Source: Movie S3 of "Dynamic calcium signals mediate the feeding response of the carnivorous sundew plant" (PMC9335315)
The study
The authors made transgenic sundews (Drosera spatulata) expressing the calcium reporter GCaMP3 and imaged leaves given live prey, touch or salts, to study calcium signalling in the feeding response. The upper leaf surface carries hairs called tentacles, most with a glandular tip (the head) that secretes sticky mucilage; the base joins the leaf blade.

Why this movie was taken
It is a close-up example of a tentacle stimulated by a moving live Drosophila melanogaster fly on a GCaMP3 leaf. GCaMP3 fluorescence is brighter when cytoplasmic calcium rises. The display runs from dark blue to green; no colour key is given, but green is presumably brighter signal. Single panel, fluorescent dissecting microscope. The printed clock (min:s) runs from 00:00 to 06:20 over 191 frames, so about 2 s per frame. Scale bar 200 µm. Whether 00:00 is the moment the fly was added is not stated for this movie, and no label marks the fly or the tentacle.

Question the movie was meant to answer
Does the calcium signal in and around a tentacle change while a fly stimulates it, and if so where and when?

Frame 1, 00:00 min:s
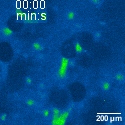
This is the upper surface of a sundew leaf, whose tentacles capture and help digest prey. Each tentacle has a glandular head that secretes mucilage and senses contact, on a stalk joined at its base to the blade. In *Drosera* generally, a struggling insect deflects the head, electrical impulses run down the stalk, and the tentacle may bend; sustained stimulation leads to jasmonate signalling and enzyme secretion. Calcium entering the cytoplasm is a likely link between these steps. GCaMP3 lets the authors ask whether a live fly raises calcium, and whether the signal stays in the tentacle or reaches the blade around its base.

At the start, the blade cells give a low, fairly even signal, with no wave or halo around any tentacle, so this looks like a baseline, although earlier contact cannot be excluded. The dark discs, about 150 µm across, are probably heads whose pigment or opacity blocks light from below. The bright rod is probably a stalk segment, and the scattered patches may be small glands or other stalks. Their brightness alone does not show high calcium, since expression, tissue thickness and autofluorescence also contribute. I cannot identify the fly or the stimulated tentacle yet.

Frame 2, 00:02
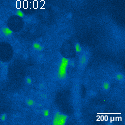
The change over these 2 s is mechanical rather than a calcium response: something above the leaf has moved, most likely the struggling fly. Several small bright patches on one side of the central stalk disappear together behind a broad, blurred shade, while patches on the opposite side hold their shape and brightness. A calcium fall would not be expected to erase scattered structures so abruptly, so an out-of-focus body passing over them fits better.

Below the central stalk, one dark disc is largely replaced by a pale band, and the forked bright structure at the field edge loses one arm. The fly may be pushing or covering tentacles there, or the disc, which I took for a head, may have been part of the insect. The new diffuse glow beside the stalk is probably a displaced or defocused structure, not a calcium rise.

The central stalk stays about as bright as before, and no halo appears in the blade around it, so contact with a responding tentacle is not yet demonstrated.

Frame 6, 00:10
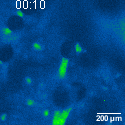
The fly is probably still struggling against the tentacles, and the leaf gives no clear calcium response yet. For about 4 s the scene barely changes. The blurred glow beside the central stalk then fades, and by 00:10 the pale band below has gone, leaving two dark discs, while the forked structure regains its second arm. Two patches far to the other side of the band dim almost at once, which fits an object shifting above the leaf, covering some tentacles and uncovering others.

The disc's return near its original place favours a tentacle head that had been covered or pushed aside, rather than the insect part I had considered.

The broad glow at the field edge and the fainter one beside the upper-left head both appear within about 2 s. They could be early calcium rises in nearby tissue, but moved, defocused structures are likelier unless they persist or spread. The central stalk shows no rise, and the blade around it no halo.

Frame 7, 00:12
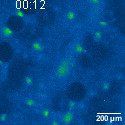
The tentacles are still being moved, and probably pulled, without a clear calcium response. In one 2 s step the fly seems to shift off the blade beyond the central stalk: several small bright patches there, probably those hidden since 00:02, reappear sharply, which fits uncovering better than several cells raising calcium at once.

The central stalk turns wide, faint and blurred, and the dark head at its upper end is no longer distinct. The stalk has probably been tilted or lifted out of focus, perhaps by sticky mucilage attached to the fly; a calcium fall alone would dim it without blurring its outline. Below it, the two dark discs give way to one sharper disc and the forked structure breaks up, so neighbouring tentacles were moved too.

The glows at the field edge and beside the upper-left head have both faded, which weakens the early-calcium reading. Patches on the undisturbed side hold steady, and no halo spreads through the blade.

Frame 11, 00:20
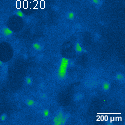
The tentacles are being tugged and released, still with no clear calcium rise. By 00:14 the central stalk is sharp again in its old place, with its dark head at the upper end. If it had been pulled, so quick a return fits passive elastic recoil; active bending and recovery would be slower. However, a diffuse glow now lies beside the stalk and shifts about the blade from frame to frame, so part of the fly, or something it drags, may simply have blurred the stalk at 00:12. A calcium wave would not be expected to jump back and forth like this.

The forked structure is probably two neighbouring stalks, since at 00:14 each arm leads to a dark head. By 00:16 both arms and most of their shared base fade from view and one head is almost gone, while the other head stays; a blurred stub of the base is back at 00:20. Both stalks have probably been pulled or tilted out of focus, the tentacle whose head vanished most strongly. Farther out, some small patches fade while others brighten, as expected from a shifting cover.

The central stalk's brightness holds from 00:14 to 00:20, and no halo spreads from its base.

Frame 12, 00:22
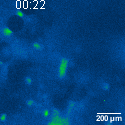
The fly has probably swung back over the blade beyond the central stalk, and the leaf still shows no clear calcium response. Within 2 s, the sharp patches above and beside that stalk vanish into an even shade and one farther down fades to a trace, much as at 00:02. Cells losing calcium should not disappear together with the surrounding detail, so covering fits better.

The central stalk dims and looks narrower without moving, while the dark head at its upper end is lost. Because several patches on the near side dim in the same step, partial shading is likelier than a calcium fall in the stalk, though brightness alone cannot exclude one.

Tentacles elsewhere are also disturbed: a pale haze now covers much of the dark head at the far edge. The glow at the lower field edge widens and regains two blurred arms, probably the forked stalks displaced out of focus. A calcium rise there is possible, but would need to persist once the stalks settle. No halo surrounds the central stalk's base.

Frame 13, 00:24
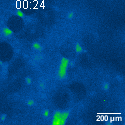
The fly has probably begun to swing off again, and the tentacles it covered or displaced are settling back within 2 s. Some of the sharp patches beyond the central stalk reappear where they were before, and the stalk regains its width and about half of its lost brightness without moving. So quick a joint recovery supports shading, not a calcium fall, at 00:22, although the cover is not fully gone. The head at the far edge has also lost its haze, while a patch in the lower corner dims, as if the cover has moved there.

The forked stalks are sharp again, with a dark head beyond each arm, so these tentacles have probably sprung back. Their shared lower part is bright again, but only at about the level it had at 00:10, before they were displaced, so refocusing accounts for most of the gain. These tentacles have been moved repeatedly, so a calcium rise there would need to exceed that level and persist while the outline stays still. The blade around both the forked and central stalks shows no spreading signal.

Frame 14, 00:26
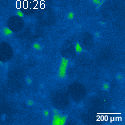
The fly is probably still withdrawing from the far side of the blade, and the leaf still shows no clear calcium response. Beyond the central stalk, the triangular patch beside its head and the small patch farther up brighten without moving. Fainter patches appear farther out, along with a larger one at the field edge, while a dark head emerges next to the triangle. Calcium rises could brighten separate patches, but would not by themselves bring a dark head into view, so further lifting of a hazy cover fits better.

The shared base of the forked stalks stays bright, but one arm has shortened and the other has dimmed, so these tentacles are still being moved or partly covered. This is not yet the steady-outline test a calcium rise would need to pass. The central stalk keeps its shape and roughly its brightness, and no signal spreads into the blade around either.

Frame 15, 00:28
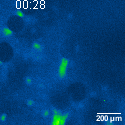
The fly has probably swung back over the far side of the blade, so the withdrawal I inferred at 00:26 was only a pause in its struggle. Within 2 s the triangular patch, the dark head beside it and the patches farther out all sink into an even shade, as at 00:02 and 00:22. The loss of a dark head along with the bright patches again points to covering, not a calcium fall. Meanwhile the patch in the opposite lower corner, dim since 00:24, brightens in place, probably because the cover has shifted off it.

The central stalk stays nearly as bright, only slightly slimmer, so this time the shade largely spares it. The forked stalks' shared base as a whole is still close to its 00:10 level; only its core is somewhat brighter. That is weak evidence for a local calcium rise, because one arm has lengthened again, so tilt or refocusing would explain it as well. No signal spreads into the blade around either.

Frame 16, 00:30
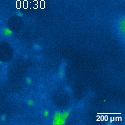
The fly has probably swung farther across the blade, and the leaf still shows no clear calcium response. Within 2 s the central stalk fades to a faint trace in its old place, most strongly toward its head end. Nearby blade tissue darkens too, and several patches on the near side dim, so shading that now reaches the stalk fits better than a calcium fall. The dark head below the stalk is also lost from view while its neighbour stays, so that tentacle has probably been covered or displaced.

The broad glow at the far field edge is probably a defocused tentacle or part of the fly; a calcium rise there would need to persist.

The forked stalks' shared base stays bright for a fourth frame, but its core is slightly dimmer and its arms have changed shape, which favours tilt over a building calcium rise. A small patch beside it brightens in place, possibly through uncovering. No signal spreads from either base.

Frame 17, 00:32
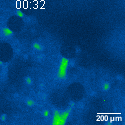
The fly has probably swung back off the central stalk, so the shaded tentacles are visible again and the leaf still gives no clear calcium response. Within 2 s the stalk returns sharp and bright along its whole length in its old place. The dark head below it and a small patch farther out on the blade reappear too, and the head at its upper end is faintly visible. A calcium rise could brighten the stalk this fast but would not restore dark heads, so this supports shading at 00:30. The blade beyond the stalk's head is still dark, so the cover has only partly lifted.

Patches near the upper-left head also brighten in place, again consistent with uncovering. The far-edge glow has largely gone, failing the persistence test for a calcium rise.

The forked stalks' shared base remains bright for a fifth frame, but its arms are now more clearly separated, so tilt or focus still confounds it. No signal spreads from either base.

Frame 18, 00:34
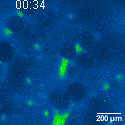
The fly has probably swung farther off the far side of the blade, extending the uncovering that began at 00:32, and the leaf still shows no clear calcium response. Within 2 s the triangular patch beside the central stalk's head returns sharply in its old place. Fainter patches farther out and one near the field edge return in part, and the dark head next to the triangle is faintly visible again; the outermost blade is still dim, so some cover remains. Separate cells raising calcium together would not also lighten the blade between them and reveal a head, so lifting of the shade fits better.

The central stalk, already clear of the cover, keeps its outline and brightness. The forked stalks' shared base is bright for a sixth frame and its arms have barely changed since 00:32. With the outline nearly still, its signal is not building; this may simply be its in-focus brightness, although a sustained calcium elevation remains possible. No signal spreads into the blade from either base.

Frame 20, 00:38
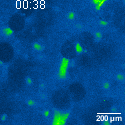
The fly has probably swung clear of the far side of the blade. The cover first returns at 00:36, when the faint far patches almost vanish. By 00:38 several are sharp, the blade between them is lighter, and the dark head beside the triangular patch is clearer.

A very bright, forked structure also comes back into view at the far field edge within this last 2 s. It is probably one or more stalks, and its core is the strongest signal here. The same structure was visible, sharp but clearly weaker, at 00:14 to 00:18, when the nearest small patch was already almost as bright as now. Uncovering alone therefore does not easily explain the gain, and calcium may have begun to rise in that tentacle while it was shaded; it needs to go on rising while still.

The patch beside the upper-left head disappears as that head shifts, suggesting the tentacle was moved over it. The forked stalks lose their thin arm, but their shared base stays bright. The central stalk is steady, and no signal spreads through the blade.

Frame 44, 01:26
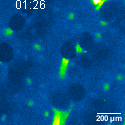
Calcium is probably rising now in several tentacles: for the first time, stalks brighten while their outlines hold nearly still. The far-edge tentacle passes the test I set at 00:38: its signal climbs over some 20 to 30 s to the strongest in the field. From about 00:58 its brightest zone also moves, by roughly 60 µm from the part nearest the dark head toward the field edge, and the part left behind dims. One limb of the forked stalks and their shared base follow, clearly brighter by about 01:10 and then holding, while the thin arm, back in view by 00:46, stays dim.

The central stalk responds later. Its head end creeps up from about 01:08 and steepens between 01:18 and 01:26, but its lower part does not change. In other *Drosera* work, action potentials start just below the head (PMC10181276), so calcium may be entering there first.

Small patches and blade tissue stay steady, which argues against general uncovering or refocusing. The staggered onsets could reflect separate contacts or a signal passing between tentacles, but no wave crosses the blade, and the fly itself is not identifiable.

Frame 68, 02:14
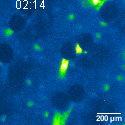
Calcium is probably rising down the central stalk from its head end. The brightest zone grows steadily from a small spot just below the head to roughly the upper two-thirds of the visible stalk, a gain of some 60–70 µm in 48 s, while the outline stays still and the lower end does not brighten. At 1–2 µm/s, this is far slower than the electrical impulses known from *Drosera*. It may be cell-to-cell spread or a graded, later rise toward the base.

The triangular patch between two dark heads brightens from about 01:34 to near saturation, also without moving, so it is probably part of another responding tentacle. The other small patches stay steady, which argues against refocusing.

In the forked pair, the same order appears. The limb dims first beside its head, while its lower part brightens once more to a peak near 01:42 and then dims too. The head's edges hold their place, so covering or bending is an unlikely cause; calcium is probably passing down this limb and being cleared behind. Beside the far-edge stalk's base, a diffuse glow grows from about 01:56 as its core begins to dim, and needs to persist. The blade around the central stalk shows no spread.

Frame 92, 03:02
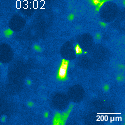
Calcium is probably travelling down the central stalk as a slow wave with a rise and a decline, rather than simply filling it. The brightest zone shifts about 60–70 µm toward the lower visible end, roughly 1.3 µm/s, while the outline stays still. The lower end, dim at 02:14, is near saturation by about 02:50, and the segment below the head meanwhile loses a good part of its rise, as if calcium there is being pumped out or sequestered. This pace fits cell-to-cell relay, though a delayed rise toward the base would look similar.

The glow beside the far-edge stalk persists, and it spreads outward into the blade by roughly 100–150 µm, growing fainter as its source dims. A second diffuse glow enters from the side edge and broadens in the same way. I had waited for such spread: calcium is probably now rising in the blade near those tentacles. Both glows advance steadily at about 2 µm/s, which a drifting, defocused object would hardly do from two places at once.

Around the central stalk, only the lower end gains a slight fringe, possibly glare. The triangular patch stays high and the forked base dims slightly, while the small patches hold steady.

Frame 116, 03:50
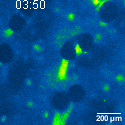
Calcium is probably now leaving the central tentacle and spreading through the leaf blade, the step I had been waiting for. The fringe at the stalk's lower end, which I had called possible glare, widens from about 03:05 into a diffuse halo reaching some 130–150 µm to either side, roughly 2 to 2.5 µm/s. Glare should shrink as its source dims, but the halo expands and thins while the stalk fades in place, its former bright lower end included. This fits calcium being cleared from the stalk while blade cells relay the signal outward, perhaps through plasmodesmata or a released ligand. In *Drosera capensis*, action potentials stop at the tentacle base and do not enter the trap tissue (PMC10181276), so the blade needs some such second carrier.

A second glow appears at the rim of the paired heads and broadens away from them as the triangular patch dims. It probably comes from that tentacle's hidden base.

The earlier glows at the far edge and side edge have not simply faded: each has moved on as a thin, weak front, now roughly 200 µm into the blade, leaving its starting place close to rest. A small patch near the side-edge glow, and one at the opposite side of the second glow, brighten modestly, possibly responding as the signal arrives. The forked stalks change little.

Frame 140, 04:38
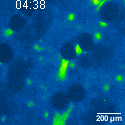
Calcium is probably crossing the blade as travelling, transient fronts, which supports the spread I inferred at 03:50. The halo from the central stalk becomes a ring, leaving blade cells behind it near baseline by about 04:22. The glow beyond the paired heads becomes an arc that advances at about 2.4 µm/s and fades by 04:38. Simple dilution would leave the signal highest at its source, so a relay with calcium clearance behind the front fits better.

The fronts also run into one another. The arc from the paired heads meets the weak front from the far-edge tentacle at about 04:10, and the central ring on its head-end side at about 04:26; they merge and fade there, and neither visibly re-enters the other's territory. Cells that have just fired are probably refractory for a while, as in other excitable tissues.

Small structures light up in place: the patch outside the paired heads brightens strongly around 04:14–04:22 as the arc reaches it, and one beside the central stalk's head end rises more slowly. These may be small glands recruited by the blade signal, and their brightness outlasts the fronts.

The central stalk keeps draining from its lower end while its head end holds. The forked stalks' base dims modestly.

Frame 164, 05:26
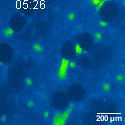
Calcium in most of the blade is probably returning to rest, while small structures embedded in it respond on a slower schedule. The halo's remnants on the upper side of the central stalk are mostly gone by about 05:02. Beyond its lower end, toward the side edge, a weak patch where the central and side-edge fronts meet lasts until about 05:14 to 05:20. No new front leaves any stalk. This fits clearance behind several self-limiting waves, one from each responding tentacle, probably by calcium pumps and exchangers.

The presumed small gland beside the stalk's head end keeps brightening into a compact spot, and two others on the side facing the upper-left heads also strengthen. The one beyond the paired heads that rose earlier is now slightly dimmer, as are several nearby. These staggered changes suggest delayed, transient responses to the passing signal, although slight focus shifts could contribute to the smaller ones.

The central stalk keeps its outline and dims a little further, as does the triangular patch. Both now hold only about a fifth of their earlier rise, so clearance there probably outpaces entry, with a small excess persisting, mostly toward the head end.

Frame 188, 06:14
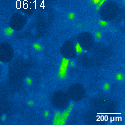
Blade calcium is probably rising again in one region while the small glands continue on their own schedules. A faint, diffuse band starts by about 05:46 to 05:50 in the blade below the far-edge head, beside small glands that had responded earlier, and builds along the gap between the far-edge stalk and the paired heads. By 06:14 it is some 450 µm long. It lies among small structures that keep their outlines, so refocusing is an unlikely cause. It leads slightly at the side-edge end and then rises almost together along its length, so it does not look like one ring launched from the far-edge tentacle, which is not rising. A second, weaker haze spreads around the gland nearest the upper-left heads.

The presumed gland beside the central stalk's head end fades steadily to a faint spot, so its response was a transient of about two minutes, consistent with calcium being cleared. Three others, two facing the upper-left heads and one below the side edge, peak near 05:50 to 06:00 and begin to fade. Another, at the side edge, brightens in place for a second time. Opposite trends argue for separate cellular responses, not a change in illumination.

The central stalk and triangular patch change little and stay only modestly above their levels before the rise, so most of that calcium has been cleared.

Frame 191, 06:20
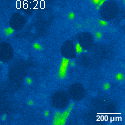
Calcium in the leaf hardly changes over these last 6 s. The faint band in the blade between the far-edge stalk and the paired heads persists in all frames, slightly stronger, while the small structures within it hold their outlines. A second, weaker calcium rise in the blade is therefore likelier than a flicker. At the earlier 2–2.5 µm/s, a front would move only about 12–15 µm in this time, so its direction and source remain unknown.

The central stalk and triangular patch end only slightly above their levels before the rise, with about a fifth of the gain left, and the forked stalks' base is back near its first level. Calcium clearance has therefore nearly caught up with entry in these tentacles. The far-edge tentacle also stays far below its peak, although its resting level was never clearly seen. The presumed gland beside the central stalk's head stays faint, and the one at the side edge stays bright. The central stalk has not visibly bent, so this movie does not link its calcium rise to movement.

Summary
Sundew tentacles sense prey at their glandular heads, and calcium may carry that stimulus to the stalk and blade. From 00:02 to 00:38 the fly is inferred only from shading and displacement: patches, stalks and heads vanish and return together, with no clear calcium rise in the tentacles that stay in view, although the far-edge one may have begun to rise while shaded. From about 00:38 to 01:26 several tentacles brighten with nearly still outlines, the far-edge one first and the central stalk later. The far-edge, forked and central stalks each show the signal moving away from the head; in the central stalk it starts just below the head from about 01:08 to 01:18 and reaches the lower end by about 02:50–03:02, at roughly 1.3 µm/s. Fronts then spread through the blade at about 2–2.5 µm/s: from the far-edge and side-edge tentacles from about 02:00 to 02:10, and from the central base and the paired heads from about 03:05 to 03:14. Where fronts meet, they merge and fade. Most of the blade is back near rest by about 05:20. Small presumed glands brighten and fade on separate schedules, and a faint second blade rise appears from about 05:50. At 06:20 the central stalk and triangular patch keep only about a fifth of their rise, so calcium clearance has nearly caught up with entry.

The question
The movie answers this partly. It clearly shows GCaMP3 rising in tentacles and then in the blade. Frames from 01:18 to 03:02 show the downward progression in the central stalk, and those from 03:05 to 04:38 show the spread around its base. The 00:22 and 00:32 frames show why early brightness changes should be read as shading. The link to the fly is weaker: it is never identifiable, contact with the central head is not seen, and time zero is undefined. In the study's companion movie of a tentacle near the fly but not in contact with it (Movie S4), stalks, blade and small glands also brighten in turn, so a rise alone does not prove contact. Delays from contact cannot be measured.

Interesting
1. The signal moves down the central stalk at about 1.3 µm/s and through the blade at 2–2.5 µm/s, far slower than action potentials. In *Drosera capensis* those run from below the head to the tentacle base but not into the trap tissue (PMC10181276), so calcium may use a different carrier to cross into the blade. In *Arabidopsis*, touch-triggered local waves start near 12 µm/s and slow down, as expected for a diffusing amino acid (PMC9586480); here the central halo keeps nearly constant speed for about 150 µm, which suits a regenerative relay better. I am confident of the movement, less of the mechanism. Recording voltage and GCaMP3 together, with plasmodesmata or glutamate-receptor-like channels blocked, would test this.

2. Neighbouring tentacles each launch a blade wave, and colliding waves stop rather than cross. Blade cells may be refractory after firing, which would keep one tentacle's signal local and make the leaf count how many tentacles are engaged. I am moderately sure of the collisions, unsure of refractoriness, because the fronts are weak there. Deflecting one head twice, at varied intervals, would measure any refractory time.

3. Small presumed glands brighten as or after the blade signal passes, some for minutes; the side-edge one rises twice and is brighter at 06:20 than at 00:00. They could be absorptive glands primed for feeding, and the late blade band starts beside glands that had already responded. I am moderately sure of the response, unsure of the cell type and of any link to the band. Confocal imaging, longer recordings, and ablating a strip of blade between tentacle and gland would test this.

